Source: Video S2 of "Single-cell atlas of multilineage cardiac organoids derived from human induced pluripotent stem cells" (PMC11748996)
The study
The authors differentiate human induced pluripotent stem cells (hiPSCs) into cardiomyocytes, grow them in a 3D collagen-Matrigel gel as mini-cardiac organoids, with or without added endothelial and smooth muscle cells, and study cell states by single-cell RNA sequencing and transplantation into infarcted rat hearts.

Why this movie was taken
It is part of the basic description of the organoids made by seeding day 21 hiPSC-cardiomyocytes alone (MCO_CM), with no endothelial or smooth muscle cells added; these are cultured in the gel for 14 days. Green is most likely Fluo-4 AM, the calcium dye given in the methods (brighter when calcium rises). The methods describe time-lapse imaging on an Opera Phenix system. Single panel, 61 frames; frame interval, scale, exact culture day and whether the organoids are still in the gel are not stated. The file has no descriptive caption; its identity comes from the text citing Video S2.

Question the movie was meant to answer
Does the calcium signal change over time in these organoids, and if so, where and in what pattern?

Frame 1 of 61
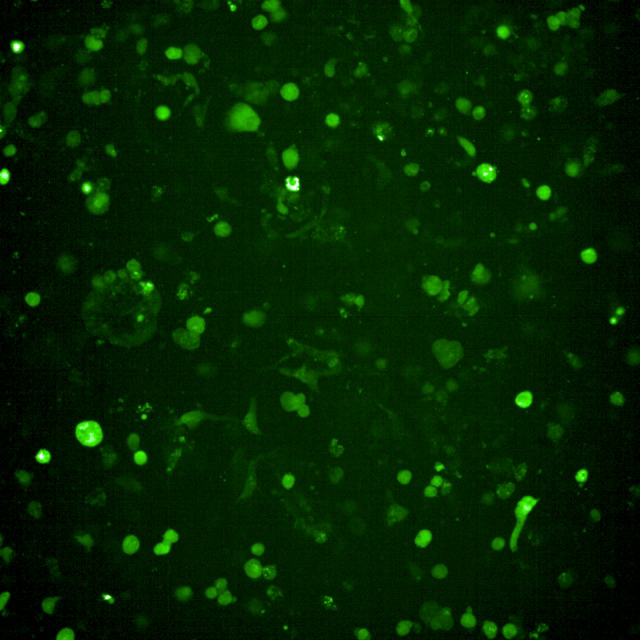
These are human iPSC-derived cardiomyocytes, most likely loaded with Fluo-4, which esterases trap in living cells and which brightens on binding calcium. In a beating cardiomyocyte, depolarization opens L-type calcium channels, and the entering calcium triggers a larger release from the sarcoplasmic reticulum through ryanodine receptors. SERCA and the sodium-calcium exchanger then clear it. Immature hiPSC-cardiomyocytes often pace themselves, and gap junctions can synchronize touching cells, so the movie can test whether calcium cycles here, and whether neighbours cycle together.

At this moment the cells form no continuous tissue. Most are rounded and lie singly or in small clusters, at several focal depths, as expected if they are still in gel. A minority have spread into spindles or sent out long processes, and a few form larger assemblies, including a dim, rounded body with small cells along its rim. With so few contacts, any rhythm would probably be local to a cell or cluster.

One frame cannot separate high calcium from heavier dye loading or greater thickness. The very bright, compact or speckled cells may be calcium-overloaded, dying, or holding dye in organelles; the evenly lit ones could be at rest or mid-transient. Only change over time will tell.

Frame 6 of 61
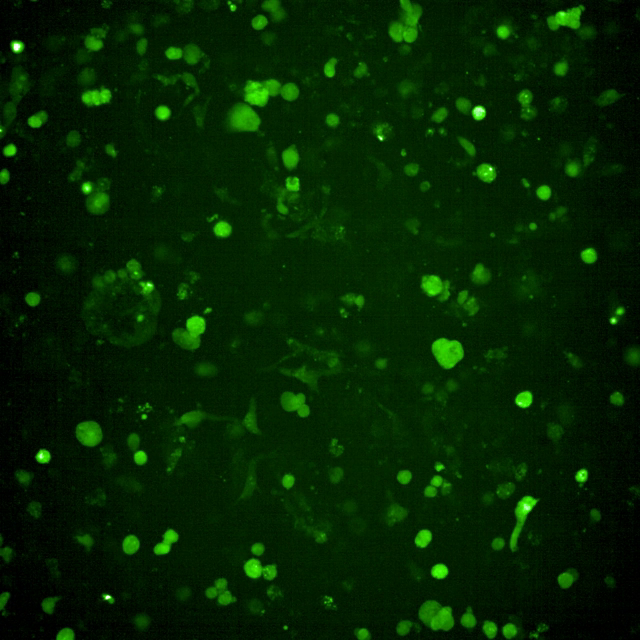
Calcium is cycling in many of these cells, but each cell or cluster mostly keeps its own time. The compact, heart-shaped cluster brightens between one frame and the next, fades over about two frames, then fires again four frames after its first peak. That fast rise and slower fall, without obvious movement, fits triggered sarcoplasmic reticulum release followed by SERCA and exchanger clearance. Its lobes brighten together, probably through gap junctions. A multi-lobed cluster far away near the lower edge is also up at frames 2 and 6, but it is brightest at 3, while the heart-shaped one fades, so they already look imperfectly matched.

Other units differ: the speckled cluster above the heart-shaped one fires about every second frame, and an upper cluster lights up only now. The wall of the large dim body brightens faintly all round at frame 2 and is back at rest by 3, so it is probably excitable. A speckled upper-right cell surges over frames 4 and 5, then recovers. Spread spindle cells stay flat, so they may be quiescent or non-myocyte.

Correcting my first note, some very bright cells were in prolonged transients, since the large round one peaks and then declines. With an unknown frame interval, I cannot give beat rates, and fast beats may be missed.

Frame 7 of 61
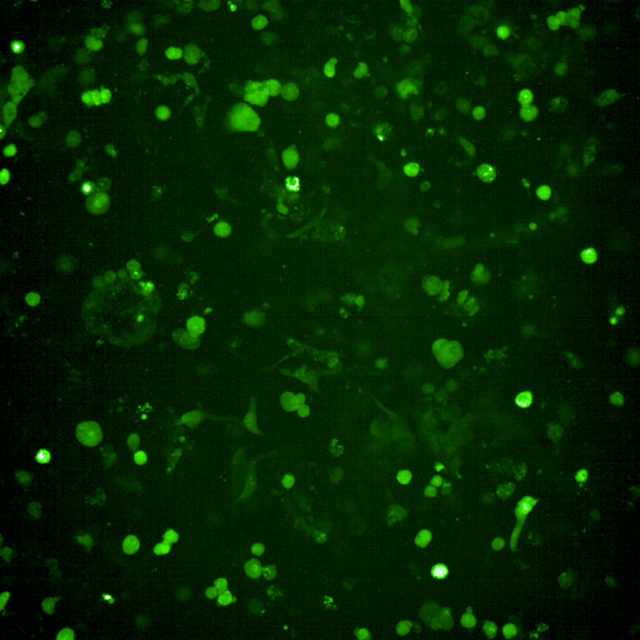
Some cells are ending a calcium transient just as others begin one, which supports local pacemaking rather than one shared rhythm. The heart-shaped cluster and the speckled cluster above it dim, as expected when SERCA and the exchanger clear calcium after release, whereas the upper cluster has only begun to fade and so clears more slowly. The lower-edge cluster falls alongside the heart-shaped one in this step, but matching phase at such a distance could be coincidence.

Meanwhile, several isolated round cells brighten, so a single cell can cycle without a visible neighbour. Two touching cells in the upper right rise together, which probably reflects gap-junction coupling, though one frame step cannot show which led.

Spread cells are not all silent. Elongated cells at the left edge, faint, broad cells right of and below the central spindles, a long curved strand right of the centre and broad cells in the upper right all light up in this one step. Their dimness between events hid them. Firing together across such distances could mean they are linked, but a single coincidence cannot show it. The central spindles do not respond, and the large dim body's wall is at rest.

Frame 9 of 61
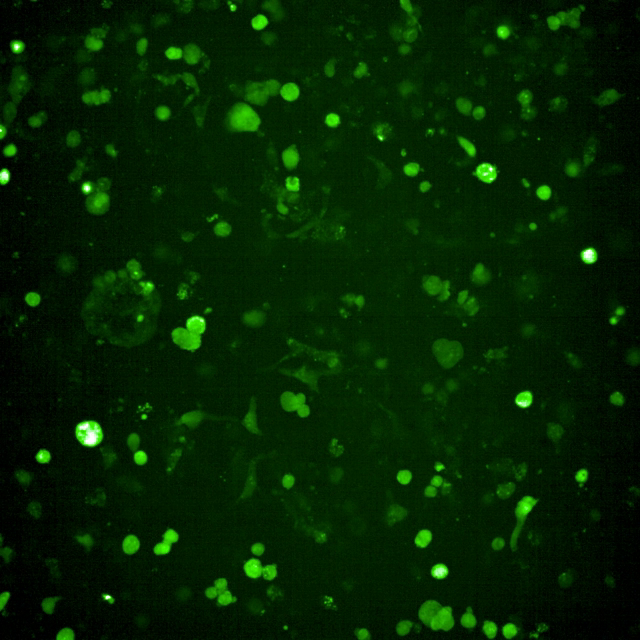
The rounded units keep cycling calcium separately, and this interval weakens the hint of synchrony between two distant clusters. The lower-edge cluster fires again at frame 9 while the heart-shaped cluster stays low, so their earlier matching phase was probably coincidence between two independent pacemakers.

Within clusters, coupling looks real but limited. The lobed group beside the large dim body rises together in one frame step, and the touching upper-right pair decays together, both consistent with gap junctions. Yet the round cell at the end of the upper cluster brightens as that cluster fades. It may lack functional junctions, or lie at another depth without contact.

Decay times also differ: the speckled cluster peaks at frame 8 and has largely recovered by frame 9, and the spread cells that lit up at 7 have lost most of their signal by 8, whereas the upper cluster takes from frame 6 to 9 to lose most of its rise. Slower removal or longer action potentials in the upper cluster could explain this. A large round cell on the left jumps to very high signal without visible shortening, so contraction remains untested here.

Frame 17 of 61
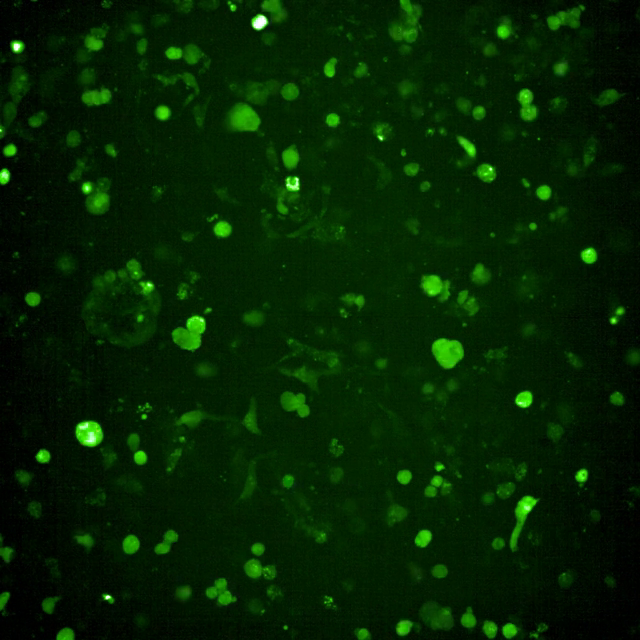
Individual cells and clusters keep repeating calcium transients at their own pace, which points to working release and reuptake in many separate pacemakers. The heart-shaped cluster peaks around frames 10, 13 and 17, its lobes always together. The lobed group beside the large dim body peaks at 9, 14 and 17 but is at rest at 13, so the two groups are not locked. At frame 17 the lower-edge cluster is dim while the heart-shaped one is bright, further evidence against long-range synchrony between them.

The large round cell on the left stays high through frame 12, drops at 13 and fires again at 17. Such recovery argues against terminal calcium overload; slow removal or a prolonged action potential is more likely. A small, very bright cell above the large dim body climbs over frames 12 to 14, when its touching neighbour also rises, but flashes again at 16 as that neighbour fades. It is therefore active, with loose coupling at most.

The large dim body's wall fires faintly at 10, eight frames after its first event, and is at rest by 11. The scattered spread cells that lit up at 7 brighten together again, faintly, at 12 and 16; a repeat every four or five frames makes a shared rhythm plausible.

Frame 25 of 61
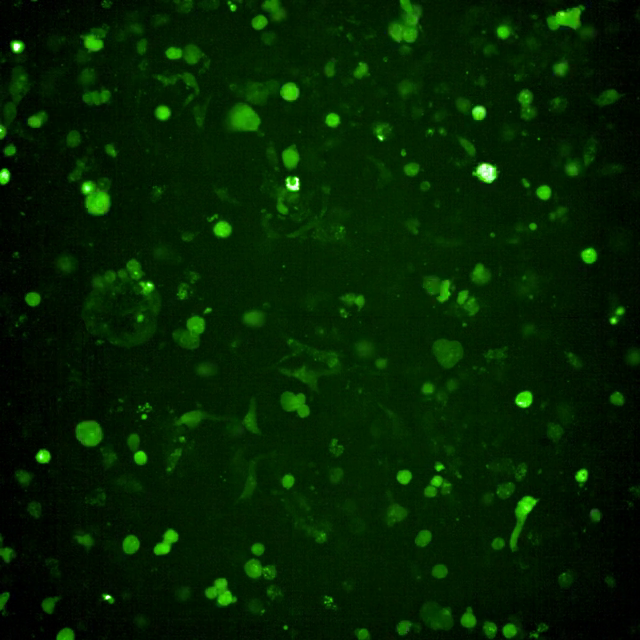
Calcium cycling continues as a patchwork of local pacemakers, with two larger events inside it. The large dim body's wall fires strongly at frame 19, lighting all round within one step and recovering by 20, nine frames after its faint event at 10. That suggests several coupled, excitable cells, or one large cell. At 21 the scattered spread cells, from the left edge to the broad cells near the central spindles, brighten together for one frame, about five frames after 16, which strengthens the case for a shared rhythm.

Contact alone does not ensure that cells fire together. The group beside the large angular body rises at 18 and fades by 21, while the round cell next to it is bright at 20 and again at 25. The speckled unit fires every second frame through 23, then skips and is low at 25. Two small cells next to it do something quite different: their calcium creeps up over many frames without beating, the touching one first. Slow store release or gradual entry in a stressed or non-myocyte cell could do this.

The heart-shaped cluster fires as one unit at 21 to 22. The large left-hand cell holds high calcium through 20, drops by 21 and stays low, repeating its plateau and full recovery. The speckled upper-right cell rests from 17 to 24 and surges at 25, a long pause for a cell that fired at 10 and 14.

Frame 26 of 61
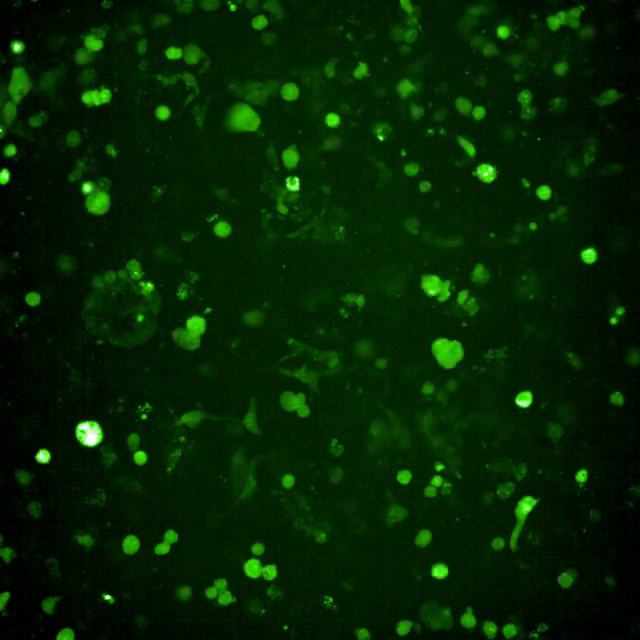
Many separate pacemakers fire in this one step while others recover, so the patchwork of local rhythms persists. The heart-shaped cluster goes from dim to bright as one unit, about four frames after its last peak, and the large left-hand cell fires again after its long rest. Elongated left-edge cells, several faint, broad cells and the curved strand also light up together, five frames after their last shared event, yet the spindle touching one of these stays flat, as do the central spindles.

The speckled unit above the heart-shaped cluster fires after its skipped beat, while the two small cells beside it stay on their slow climb and show no matching jump. Neither their ramp nor its beat seems to drive the other, so contact there gives no visible coupling. In a touching lower pair, both cells rise, and the speckled partner brightens more evenly. Its speckles are probably dye in organelles, visible when cytosolic calcium is low.

The speckled upper-right cell falls sharply after its surge at 25, as a recoverable transient should, rather than staying high as an injured cell would.

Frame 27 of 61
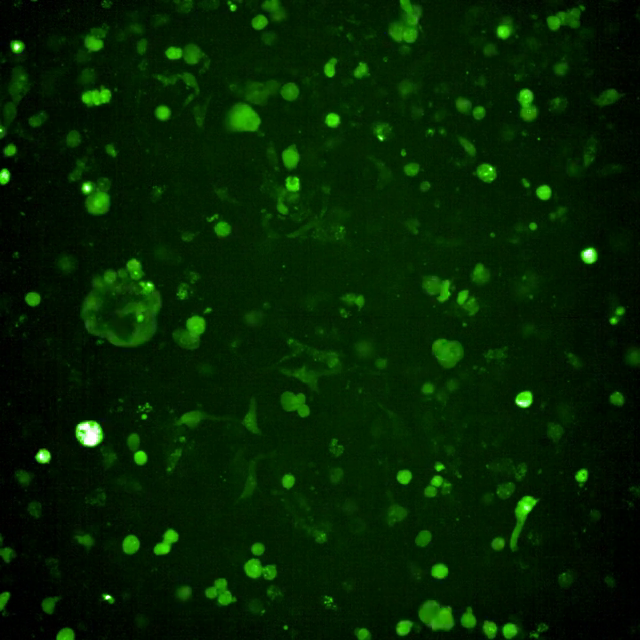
The large dim body by the left-hand lobed group fires another clear calcium transient, eight frames after its last at 19. Its lobed wall brightens all around within one frame step, along with a band crossing the darker interior, while most small rim cells change less. This suggests several excitable cells coupled through gap junctions around a cavity or a less cellular core, though one large vacuolated cell is possible. The wall's outline does not shrink as its calcium rises, so the transient comes without measurable shortening.

Elsewhere, the local rhythms stay out of phase. A cluster at the top edge, the lower-edge cluster and the touching upper-right pair fire while the heart-shaped cluster and the speckled unit above it recover. The upper cluster by the large angular body stays at rest. The large left-hand cell remains high, consistent with its prolonged transients.

The left-edge elongated cells fall one frame after brightening, together with the other spread cells, as they did after frame 7, so the transient they share is consistently brief.

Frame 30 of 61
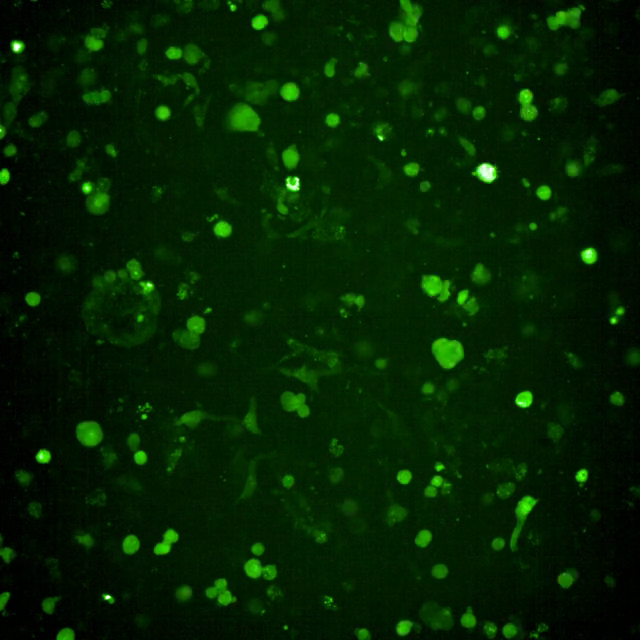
Several local pacemakers complete another cycle, and some now repeat with regular spacing. The heart-shaped cluster recovers by frame 28, stays low at 29 and fires as one unit at 30, four frames after its peak at 26. The speckled unit above it fires at 28 and 30 but not at 29, resuming its two-frame rhythm after one slip. They coincide at 26 and 30, but the extra firing at 28 shows they are not locked one to one; independent rhythms could still overlap this way.

Of the two small cells beside the speckled unit, the touching one has begun a slow decline while the farther one is still climbing. Their calcium changes over tens of frames, too gradually for the brief transients around them, and could pass from one to the other or be unrelated.

The speckled upper-right cell surges again at 30 after resting, further evidence for recoverable transients rather than injury.

The large left-hand cell stays high through 28, then drops in one step. That favours a prolonged action potential followed by efficient clearance over slow removal alone, though signal saturation could hide gradual decline. The large dim body recovers by 28, so its wall's calcium transient is brief.

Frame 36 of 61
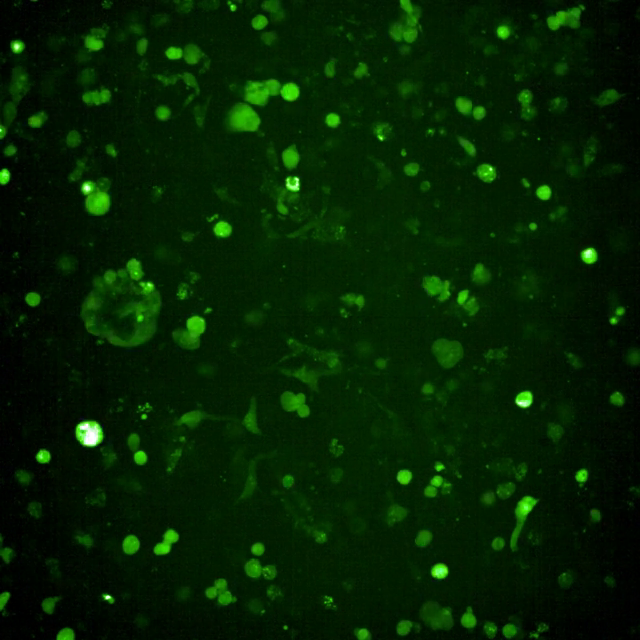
Several pacemakers now prove fairly regular, each at its own rate. The heart-shaped cluster fires again at frame 34, holds through 35 and is low at 36, keeping its four-frame interval. The large left-hand cell surges at 34 and stays high through 36; with its earlier rises at 9, 17 and 26, it repeats every eight or nine frames. That slow, steady rhythm, with long calcium plateaus, fits self-pacing far better than injury. Its last three rises coincide with heart-shaped cluster firings, but nothing visible connects them, so near-multiple periods probably explain this.

The large dim body's wall lights up again at 36 and, with 2, 10, 19 and 27, keeps an eight-to-nine-frame rhythm that trails the large left-hand cell by a frame or two. No link between them is visible, so similar periods may be enough. The wall still shows no shortening.

The group beside the large angular body fires at 34 while its round neighbour is dim, the reverse of frame 30, so those two are poorly coupled. The speckled unit fires at 33, not 32, then near 35; such one-frame slips suggest a fairly regular period slightly longer than two frames. The slow-rising small cell beside it tops out near 33 and begins to fall.

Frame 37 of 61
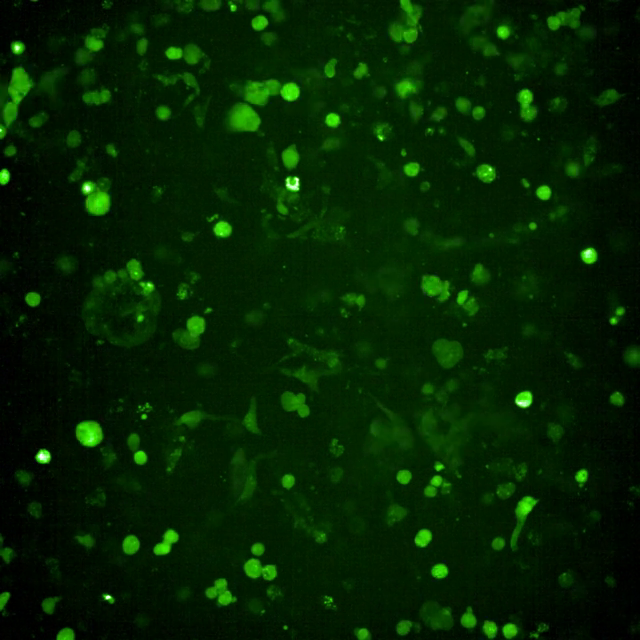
Widely separated spread cells fire together here in their strongest shared event so far, so the picture of purely local rhythms is too narrow. The left-edge elongated cells brighten in the same step as the faint, broad cells right of and below the central spindles, other dim, broad cells in the upper right and the long curved strand right of the centre. The same cells rose together clearly at 7, 21 and 26 and faintly at 12 and 16, often about five frames apart, which makes chance unlikely. They may belong to a sparse, gap-junction-coupled network, partly out of focus, with the strand as part of it; no continuous path across the field can be followed, and a shared outside trigger remains possible. The missing event near 31 could be a skipped beat or one that fell between frames. The spindle touching one broad cell again stays flat, so it is uncoupled or non-myocyte.

The rounded units still follow other schedules. The large dim body's wall recovers within one frame, whereas the large left-hand cell falls sharply after its three-frame plateau, repeating its delayed but rapid clearance. The heart-shaped cluster stays low. In the touching lower pair, both cells brighten together again, supporting coupling there.

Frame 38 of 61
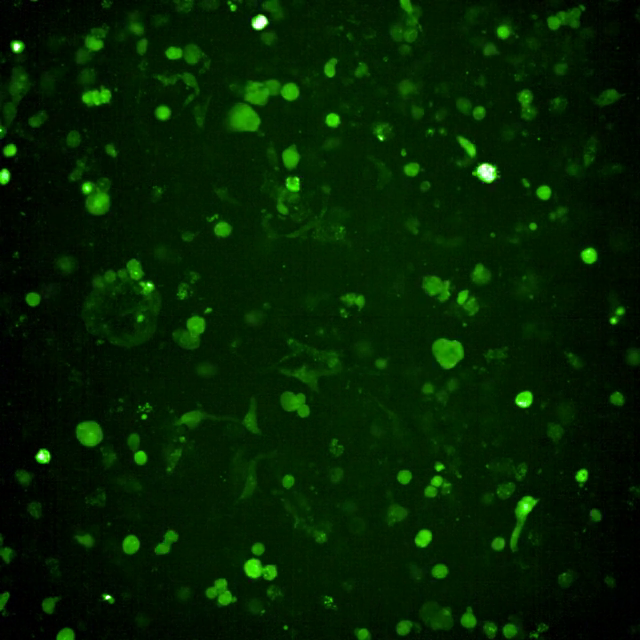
The widely spread cells that fired together now recover together, which strengthens the case that they share a rhythm or trigger. The left-edge elongated cells, the faint broad cells right of and below the central spindles, and the broad upper-right cells all lose most of their signal in one step. Matching rise and fall suggests similar, brief transients with efficient clearance, probably by SERCA and the exchanger. The spindle touching one broad cell stays visible and unchanged as that neighbour fades, so it still looks uncoupled or non-myocyte.

The heart-shaped cluster fires as one unit while these cells recover, again four frames after its last onset, so its pacemaker is steady and separate from theirs. A three-lobed cluster in the upper left also brightens as a unit, consistent with gap-junction coupling. The speckled upper-right cell surges again, after 5, 10, 14, 25 and 30; the uneven intervals suggest irregular, recoverable firing, though missed beats remain possible.

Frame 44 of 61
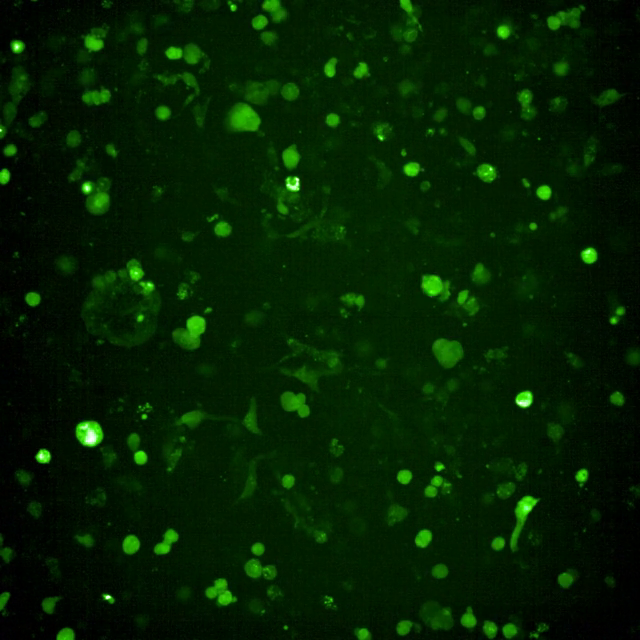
Local pacemakers keep firing, but their intervals now vary more than I thought. The heart-shaped cluster stays high through frame 39, recovers by 40 and fires as one unit at 43, five frames after its last onset rather than four. Small drift in its rate, or a true period just above four frames, would explain this.

The large left-hand cell fires at 40, only six frames after 34, so my eight-to-nine-frame rhythm was too regular. It does so while the heart-shaped cluster is low, supporting independent pacing. It holds high calcium through 44, its usual long plateau. The large dim body's wall brightens at 39, three frames after its last transient and this time ahead of the left-hand cell, so its earlier habit of trailing that cell was probably coincidence.

The scattered spread cells brighten together faintly at 42, five frames after 37, in keeping with their usual spacing.

The speckled unit fires at 42 and 44, on either side of the heart-shaped cluster's peak, so the two are not locked. A small, boxy cell near the upper centre brightens at 39 and stays high through 44. It has dropped and risen several times before, as at 27 and 38, so this is more likely a prolonged transient than calcium overload.

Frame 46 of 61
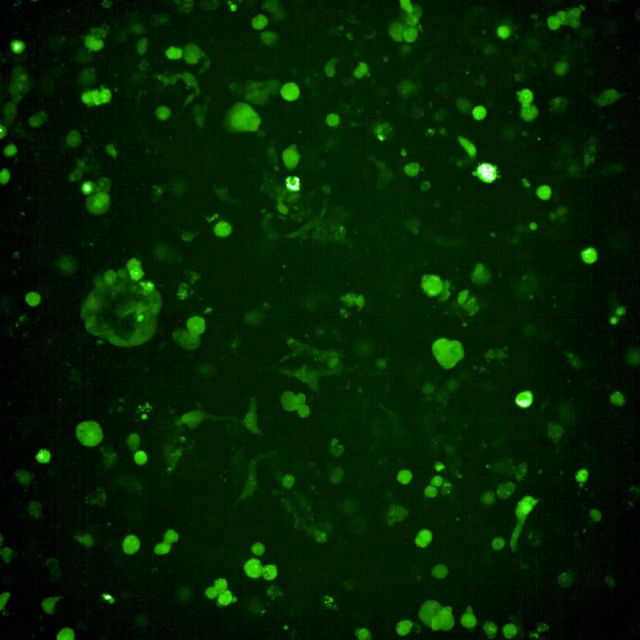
The cells still fire as separate units, and a small boxy cell near the upper centre now answers my doubt about overload. Its signal drops at frame 45 nearly to its earlier low level and rises again at 46, so it can remove calcium and is cycling.

The large left-hand cell ends its plateau in one step at 45, again pointing to a prolonged action potential followed by quick clearance. The large dim body's wall fires at 46, seven frames after its last transient. The speckled upper-right cell rises slightly at 45 and surges at 46, eight frames after its last surge.

The heart-shaped cluster, only partly recovered at 44, climbs through 45 and 46, about three frames after its peak at 43. Coming after a five-frame interval, this suggests a pacemaker that jitters around four frames rather than one that has sped up. The touching lower pair and upper-right pair each rise together again, supporting local coupling, while the round cell beside the large angular body brightens without that body changing.

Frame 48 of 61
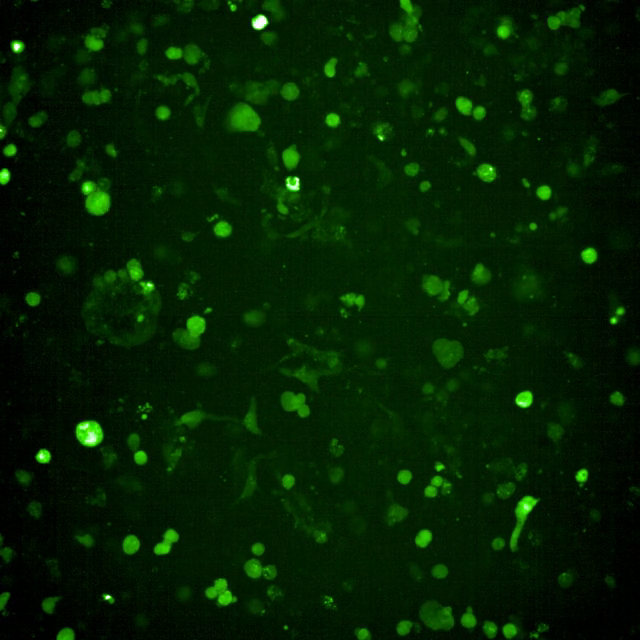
Several pacemakers hand over in these two steps, and touching cells show both tight and absent coupling. The large dim body's wall clears its calcium by frame 47, exactly as the lobed group beside it fires; that group recovers by 48. This alternation argues against good electrical coupling between them, although a slow, weak link could delay spread. The heart-shaped cluster and the speckled unit above it also recover by 47.

The large left-hand cell fires at 48, eight frames after its last onset, with very bright internal patches that may reflect uneven release, organelle dye or thickness. A round cell near the top edge brightens over both steps, a slower rise than most.

In the touching lower pair, both cells dim together at 48, and the partner's speckles reappear, supporting coupling and organelle-held dye. By contrast, a cell above the large dim body brightens at 48 as its small neighbour fades, so contact there does not impose a shared rhythm.

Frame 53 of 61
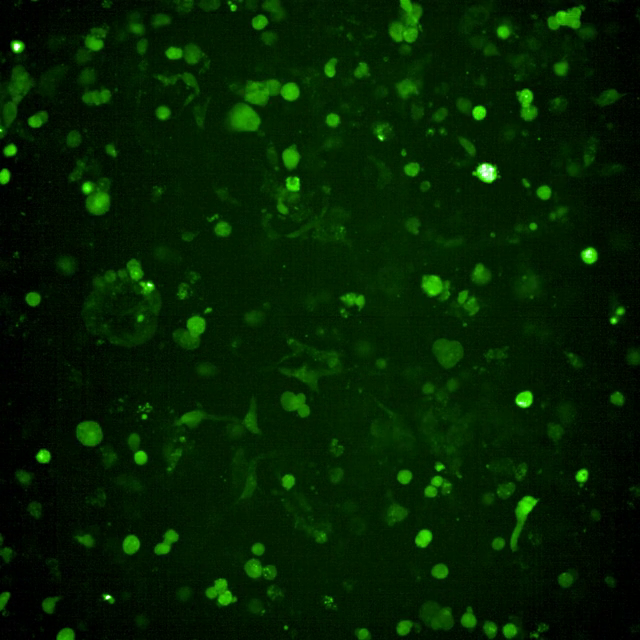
Widely separated spread cells light up together again at frame 53, which strengthens the case for a shared rhythm or trigger. The left-edge elongated cells, the faint broad cells right of and below the central spindles, broad upper-right cells and the curved strand brighten in that step, as at 7, 21, 26 and 37, and more faintly at 49, four frames earlier. Their varying brightness fits a brief transient caught at different phases. The central spindles stay flat. A sparse coupled network remains a guess, since no continuous link is visible.

The rounded units keep separate schedules. The heart-shaped cluster fires at 50 and recovers by 51, just as the lobed group by the large dim body fires. Contact again gives mixed results: the touching lower pair fires together at 51, but of two adjacent upper-right cells, one surges at 51 while the other stays low, so any coupling there is weak.

The large left-hand cell falls over about two frames after 49, so its one-step clearance is not fixed. The speckled upper-right cell surges again, and its last intervals (eight, eight and seven frames) suggest more regular pacing than I described.

